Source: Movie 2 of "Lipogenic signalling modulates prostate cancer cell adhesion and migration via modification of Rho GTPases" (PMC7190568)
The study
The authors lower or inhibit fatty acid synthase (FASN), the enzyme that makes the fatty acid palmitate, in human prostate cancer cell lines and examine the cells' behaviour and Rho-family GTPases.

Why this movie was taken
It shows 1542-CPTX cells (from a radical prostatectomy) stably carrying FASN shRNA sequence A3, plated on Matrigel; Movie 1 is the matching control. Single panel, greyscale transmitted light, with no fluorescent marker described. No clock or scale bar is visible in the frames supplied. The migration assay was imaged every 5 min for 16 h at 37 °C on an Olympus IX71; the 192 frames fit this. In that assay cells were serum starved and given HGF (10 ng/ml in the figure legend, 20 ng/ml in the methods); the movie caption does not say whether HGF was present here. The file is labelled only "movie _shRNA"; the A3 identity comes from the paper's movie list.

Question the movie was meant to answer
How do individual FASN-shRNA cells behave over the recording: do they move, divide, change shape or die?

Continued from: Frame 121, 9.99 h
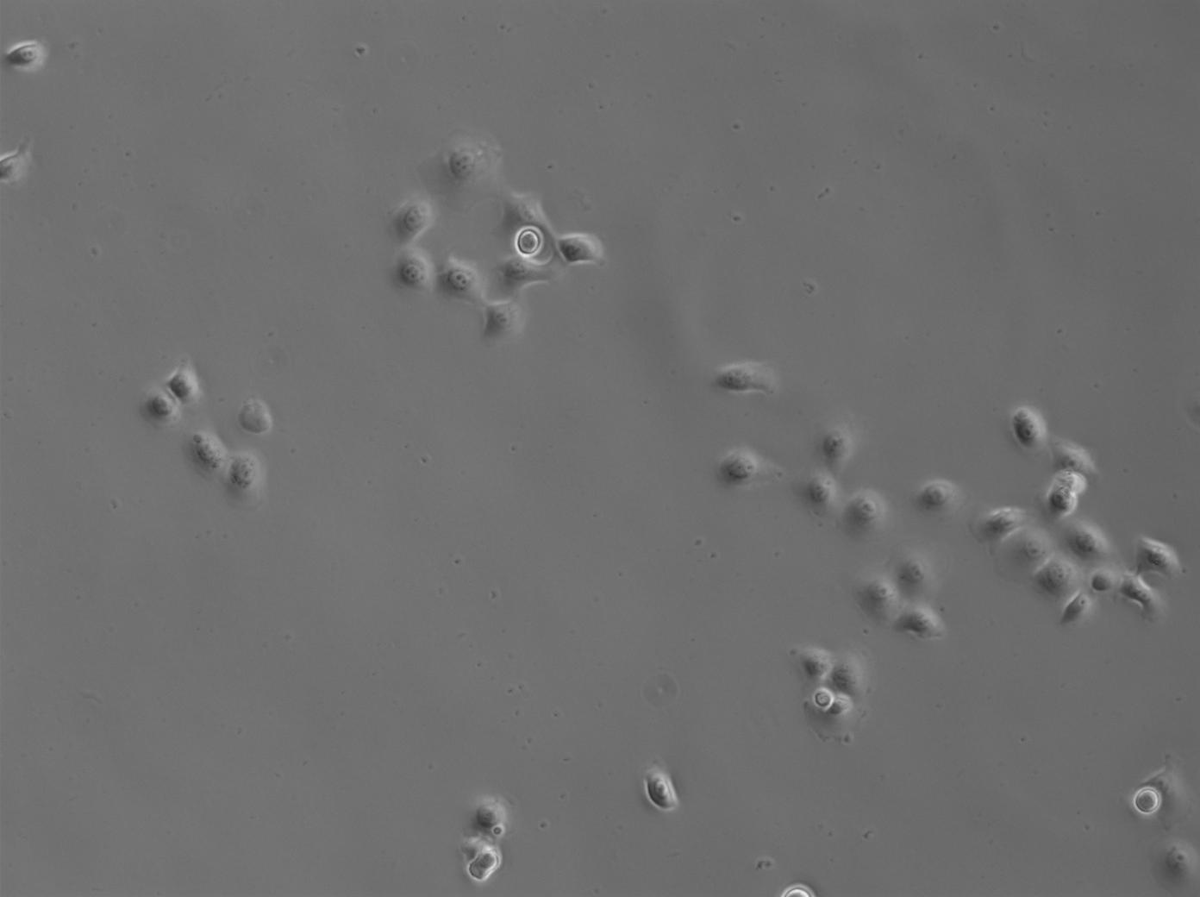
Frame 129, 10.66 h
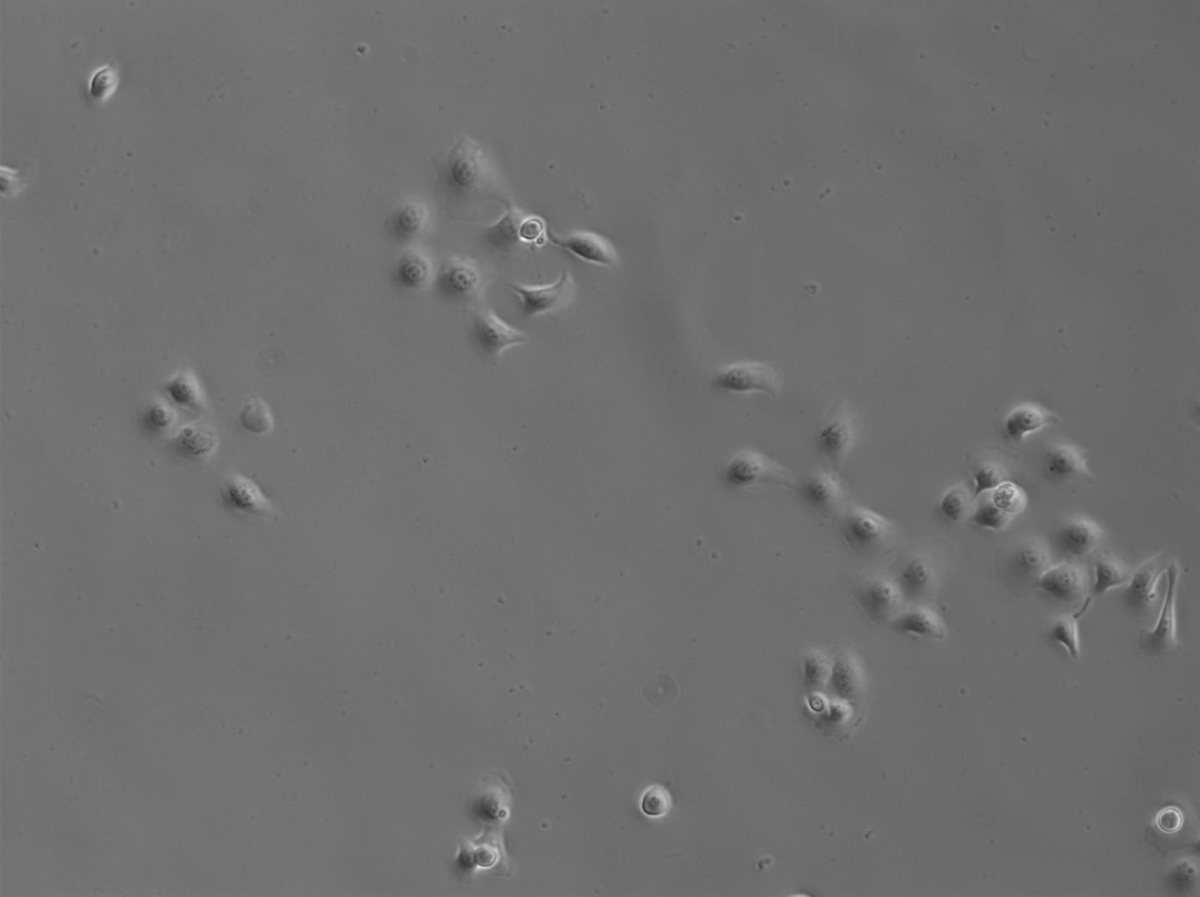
Several FASN-shRNA cells now turn their shape changes into real displacement. The compact cell that entered at upper left keeps one heading for about two body lengths in 40 minutes, the kind of sustained polarity most cells have lacked. On the right, a cell leaves the cluster, stretches into a spindle touching the refractile pair by 10.32 h, then shortens against it by 10.57 h. The pair drifts toward it over the same period, perhaps partly pulled through the contact.

Tension between cells is also visible: the lower-left daughters of the left-hand group stretch a link that is gone by 10.57 h, one rejoining the upper pair while the other moves away. A thin tether between two right-hand cells still holds. In the upper cluster, the cell beneath the round one contracts into a crescent.

The bottom cell completes its division: it is two equal round daughters by 10.07 h, about an hour after rounding, and one begins to flatten by 10.5 h, so this is another mitosis of ordinary length. The lower-centre cell rounds by 10.66 h, possibly entering mitosis. The long-rounded upper cell looks smaller from 10.32 h, with small bodies beside it, which hints at blebbing and dying but is not conclusive.

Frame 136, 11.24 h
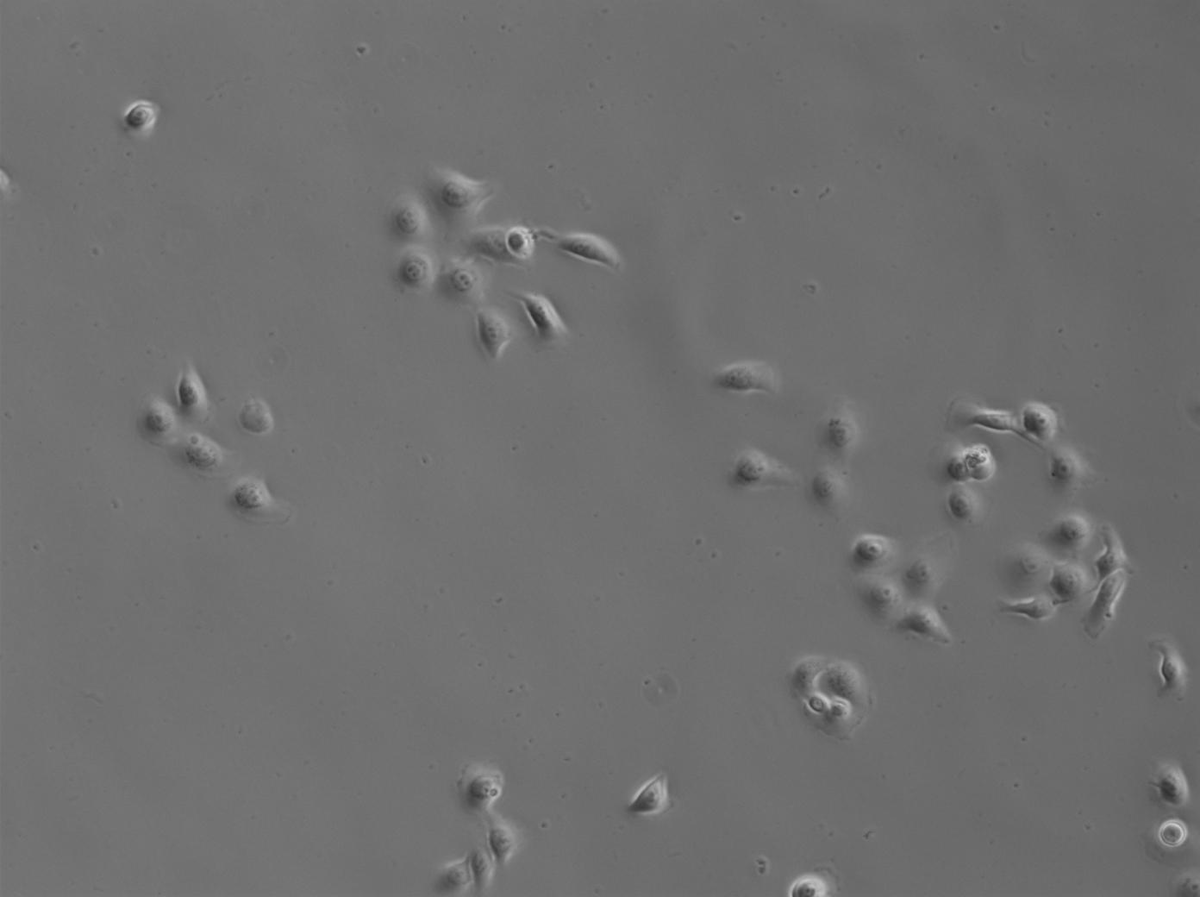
FASN-shRNA cells again break contacts by contracting and repolarising, and some move off. At the far right, two stretched partners stay joined at 10.82 h but are apart by 10.99 h; one withdraws into the cluster while the other moves away, compact then elongated, as expected when pulling exceeds adhesion. The cell beside the refractile pair elongates by 10.99 h, fans out a lamella and slides off toward its upper neighbour by 11.15 h. The refractile body itself now has two parts, a lobulated core against a smooth bulge, as in a blebbing, dying cell, and it shifts with the cell it clings to; without a viability marker, death is likely rather than proven.

The lower-centre cell corrects my suggestion of mitosis: it elongates from 10.74 h and is three-pointed by 11.24 h, undivided, so rounding here can be reversible contraction. The bottom cell's two daughters are both flattened by 10.91 h and line up with an older attached neighbour as a chain. The upper-left cell travels another body length, then compacts. The long-rounded upper cell has not visibly broken up and now overlies a flattened neighbour, which weakens the dying reading.

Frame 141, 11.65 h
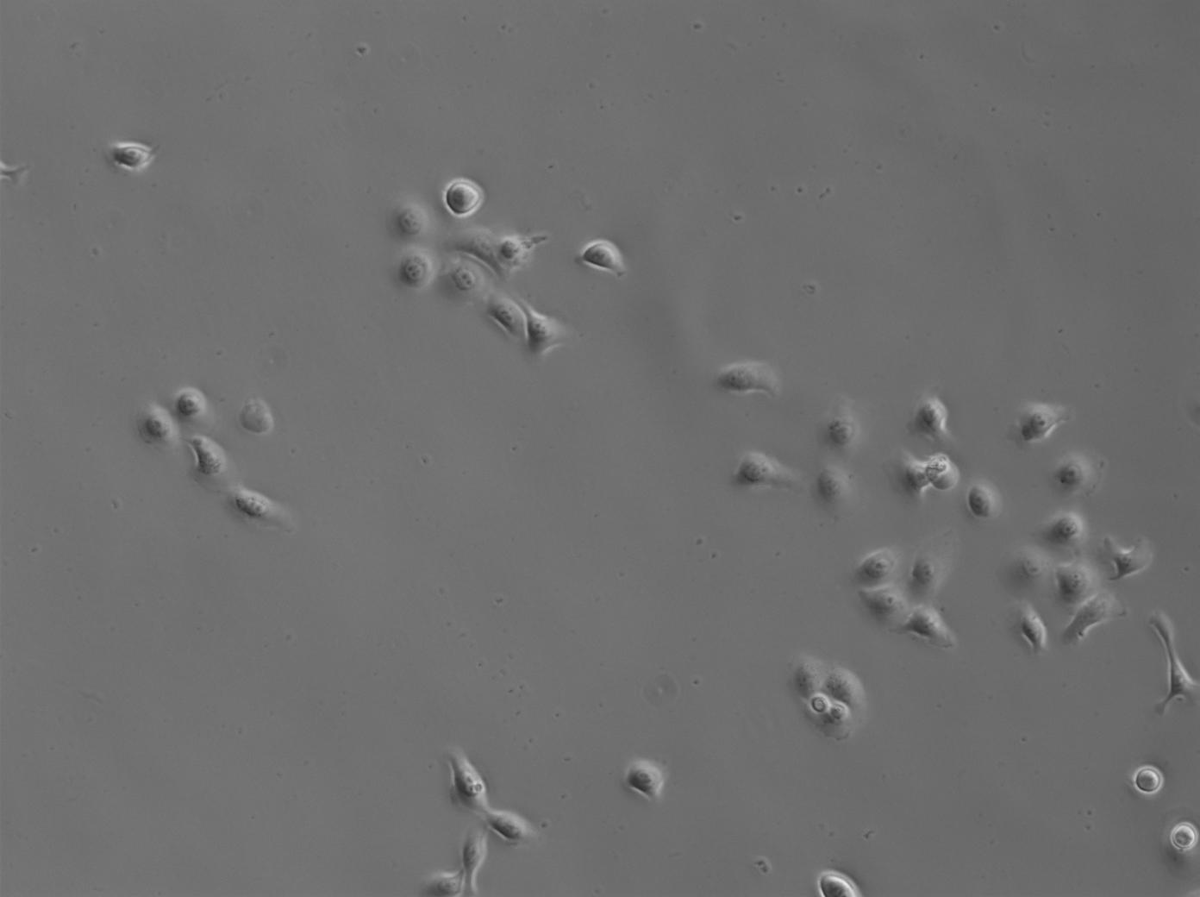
FASN-shRNA cells keep breaking contacts by pulling in their own tails, and two more round up. The cell above the refractile pair, stretched onto its upper-right neighbour at 11.24 h, drops its link and is compact by 11.40 h, fitting myosin-driven release. In the far-right cluster, the lower cell withdraws its outward process, frees itself by about 11.57 h and becomes a short spindle, while the two outer partners part and fan out lamellae. The cell beyond them instead grows a long process with little body movement.

The top cell of the upper cluster goes from spread to round and refractile mostly between 11.40 and 11.49 h, and the lower-right cell rounds by 11.65 h; both are probably entering mitosis, though reversible contraction remains possible. The long-rounded upper cell loses its smooth bright outline and looks spiky by 11.65 h, as its tether to the right-hand spindle disappears. It may be re-attaching undivided, though overlap with the flattened cell beneath obscures this. No division is clearly completed.

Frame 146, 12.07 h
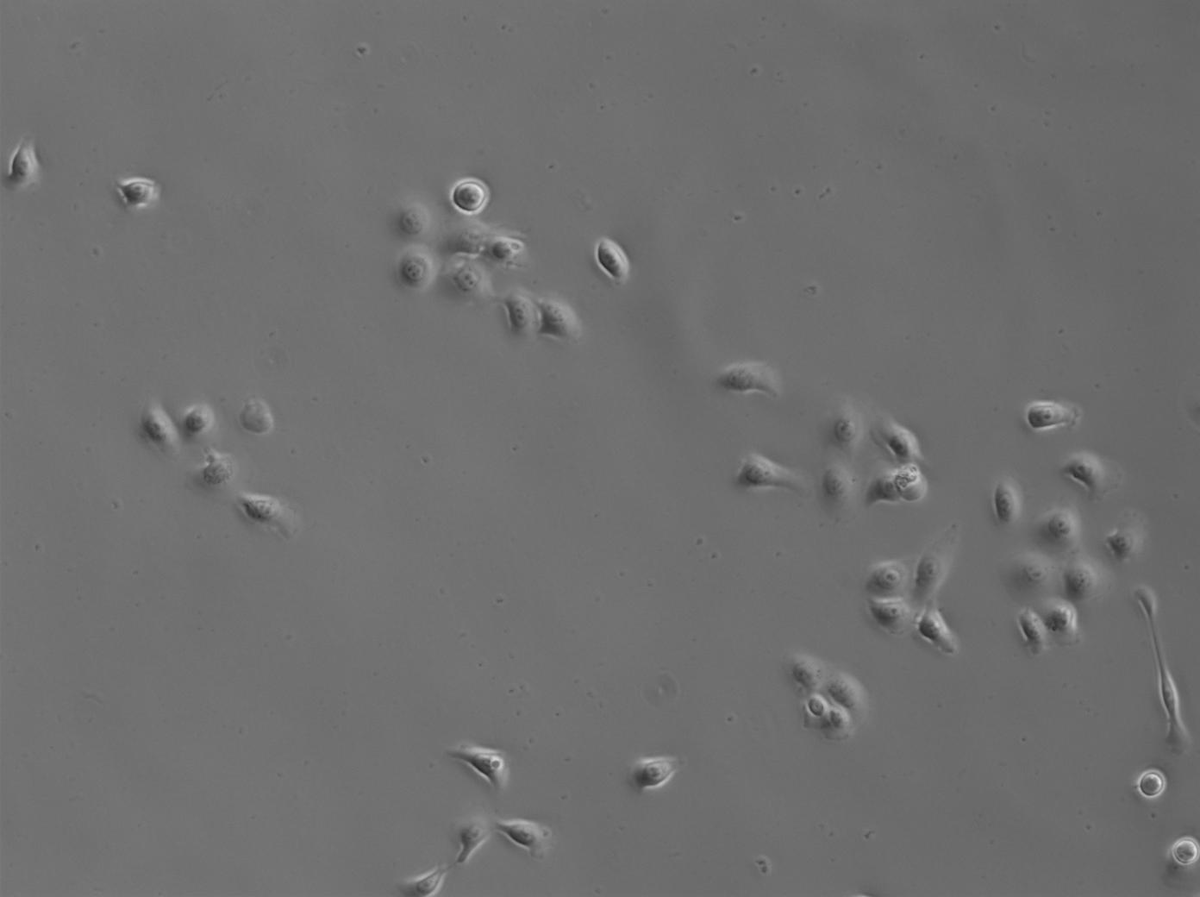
FASN-shRNA cells go on protruding and repolarising quickly, but most of this activity still costs them little ground. In the far-right cluster, the lower spindle grows an outward process to its longest at 11.90 h, withdraws it within about 10 minutes and ends beside its neighbour. That neighbour, broadly spread at 11.82 h, is refractile and compact by 11.99 h, then less bright against the spindle at 12.07 h, so this looks like reversible contraction, not mitosis. The lower-centre cell swings its long axis by roughly a right angle almost in place.

The long far-right cell now does travel: its body advances while the opposite tip stays nearly fixed, drawing out the tail, probably because rear adhesions are slow to release. The upper-left cell moves another body length as a newcomer enters behind it.

The top upper-cluster cell stays round about 35 minutes after rounding, and both lower-right round cells stay undivided, all still compatible with mitosis. The refractile pair shifts with the cell beneath it, suggesting passive carriage.

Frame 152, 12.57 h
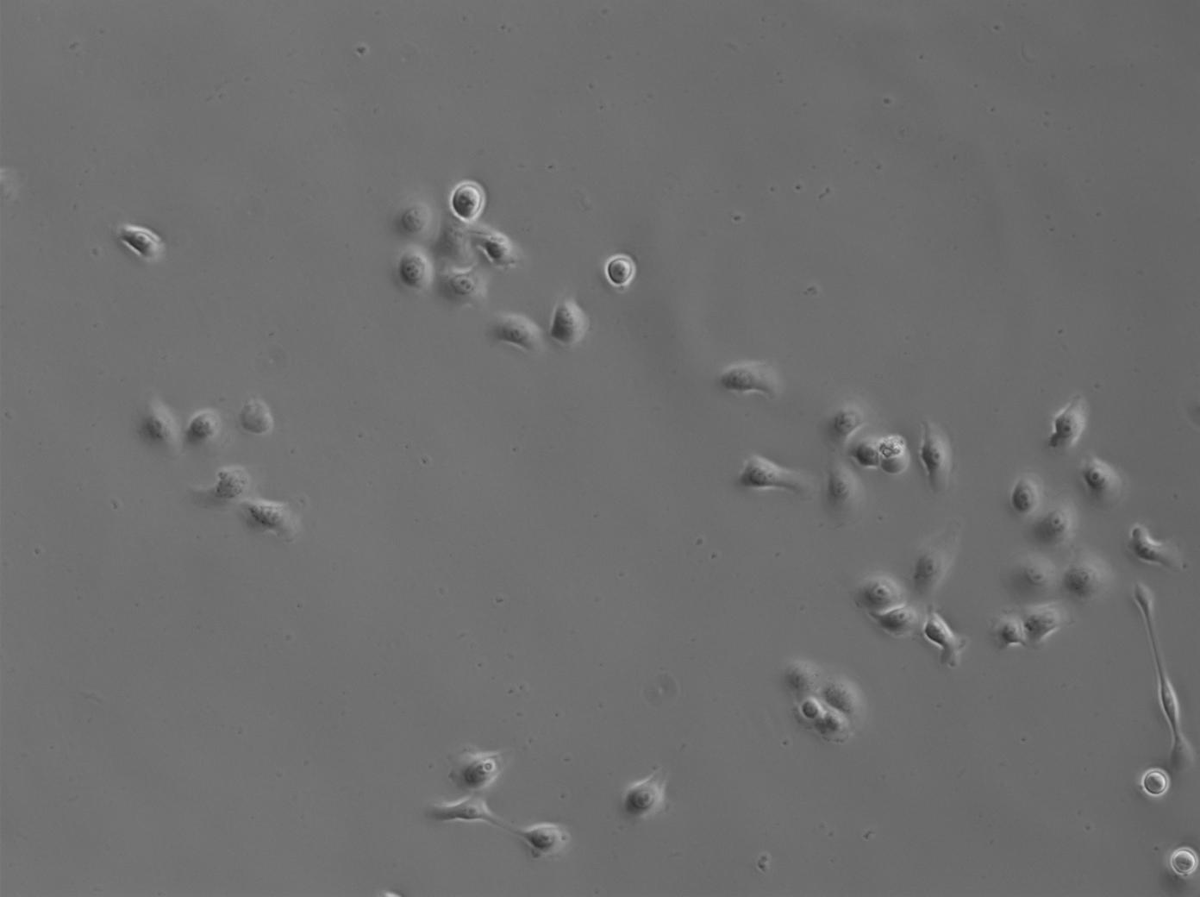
FASN-shRNA cells keep trading contacts by stretching and letting go. The spindle above the refractile pair curls around it by 12.24 h, slides to its far side and is separate by 12.57 h, while the pair shifts the other way together with the cell beneath it, again fitting passive carriage. At the far right, a compact cell draws out toward its upper neighbour by 12.49 h and shortens within about 5 minutes, probably by rapid myosin-driven release. The long cell beyond it stays stretched with both ends held, so its advance has stalled.

The spindle beside the upper cluster rounds between 12.49 and 12.57 h, possibly entering mitosis. The top upper-cluster cell remains undivided about 1.1 h after rounding, as do both lower-right round cells. The long-rounded upper cell now appears elongated and attached, supporting re-adhesion without visible division.

At upper left, the travelling cell turns downward for about a body length, while the newcomer reverses and leaves.

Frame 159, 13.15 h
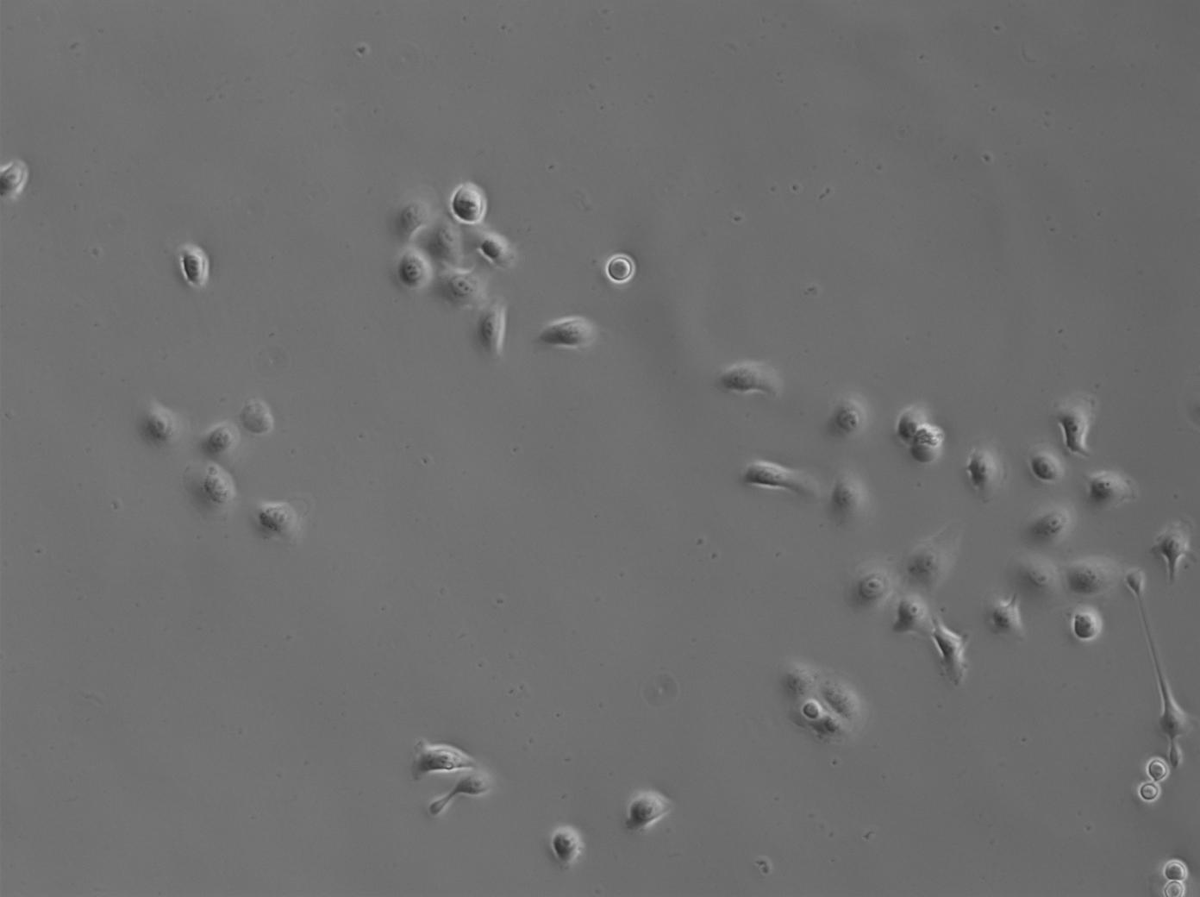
FASN-shRNA cells complete two divisions almost together. Both lower-right round cells are still spherical at 12.99 h, have elongated by 13.07 h and are paired small round bodies by 13.15 h. Cytokinesis therefore takes only about 10 minutes once it begins, yet the waits before it differ widely: the cell that rounded by 11.65 h waited about 1.4 h, its neighbour near the edge, round since about 9.0 h, about 4 h. Probably most of that time goes into chromosome alignment, with actomyosin ring closure fast and intact. Whether these daughters re-adhere is not yet visible.

The top upper-cluster cell is still undivided about 1.7 h after rounding, so its mitosis, if that is what it is, is running slow; the former spindle beside it stays round. In the far-right cluster, a cell leaves its partner by 12.74 h and draws in to a compact, refractile form by 13.15 h, either mitotic entry or reversible contraction.

Elsewhere, the lower-left link snaps by 12.82 h, and the freed cell compacts while its partner swings back to its neighbour. The refractile pair again moves with its attached cell. The long cell's body slides, but its far tip holds.

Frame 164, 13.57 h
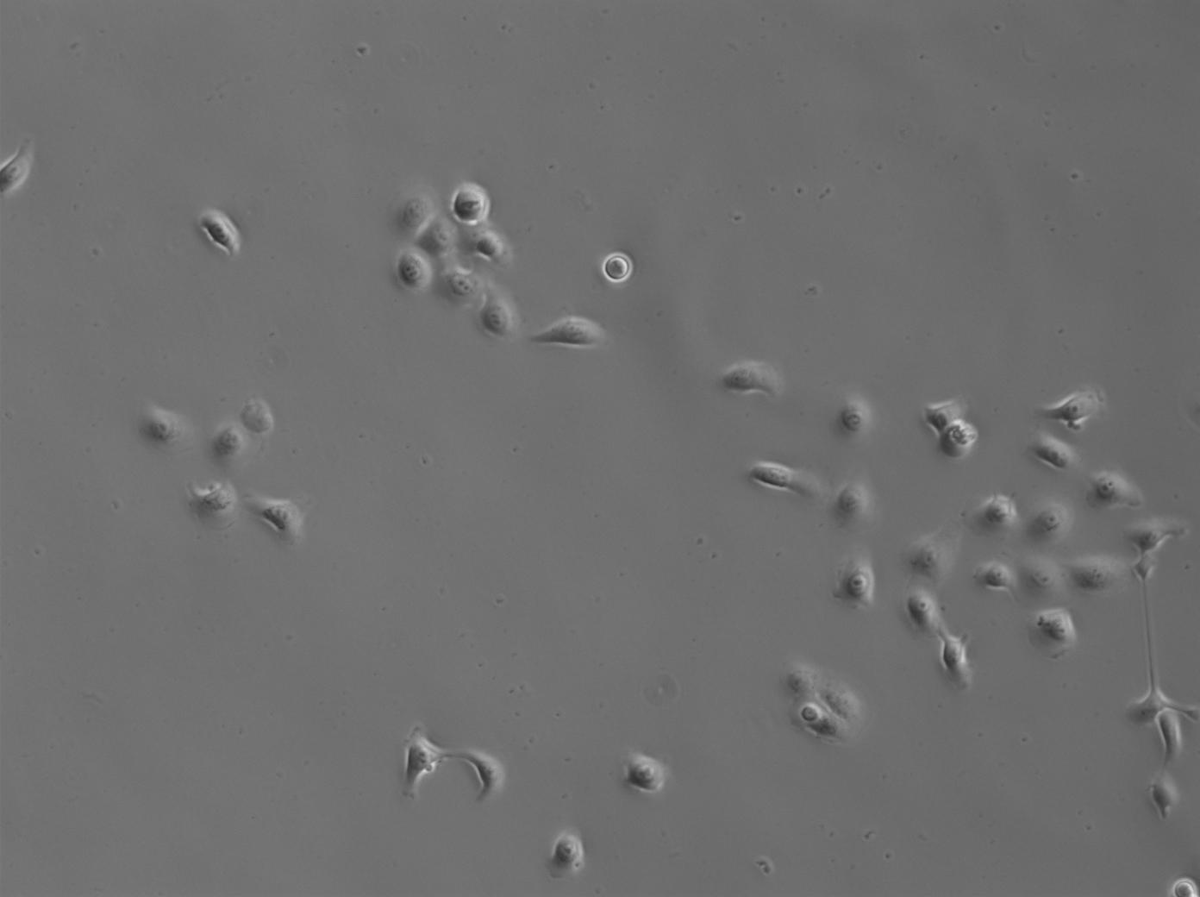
FASN-shRNA daughters regrip the matrix very quickly here, answering what was open at 13.15 h. The upper cell of the newly divided lower-right pair lengthens by 13.24 h, and both are attached spindles joined by a thin thread by 13.32 h. They have moved apart by 13.57 h, so integrin adhesion and actin-driven spreading restart within about 10 minutes, probably while a midbody or retraction fibre still connects them. The other pair is too near the edge to follow.

The compact far-right cell spreads by 13.24 h and fans out a lamella without dividing, so its rounding was reversible contraction. Its left neighbour briefly rounds at 13.40 h, then re-extends beside the cell above. The long cell sends out side processes while its far tip holds and meets a neighbour, suggesting competing fronts.

The refractile pair again shifts with its attached cell. The top upper-cluster cell stays round and undivided after about 2.1 h, and the former spindle beside that cluster after about 1 h.

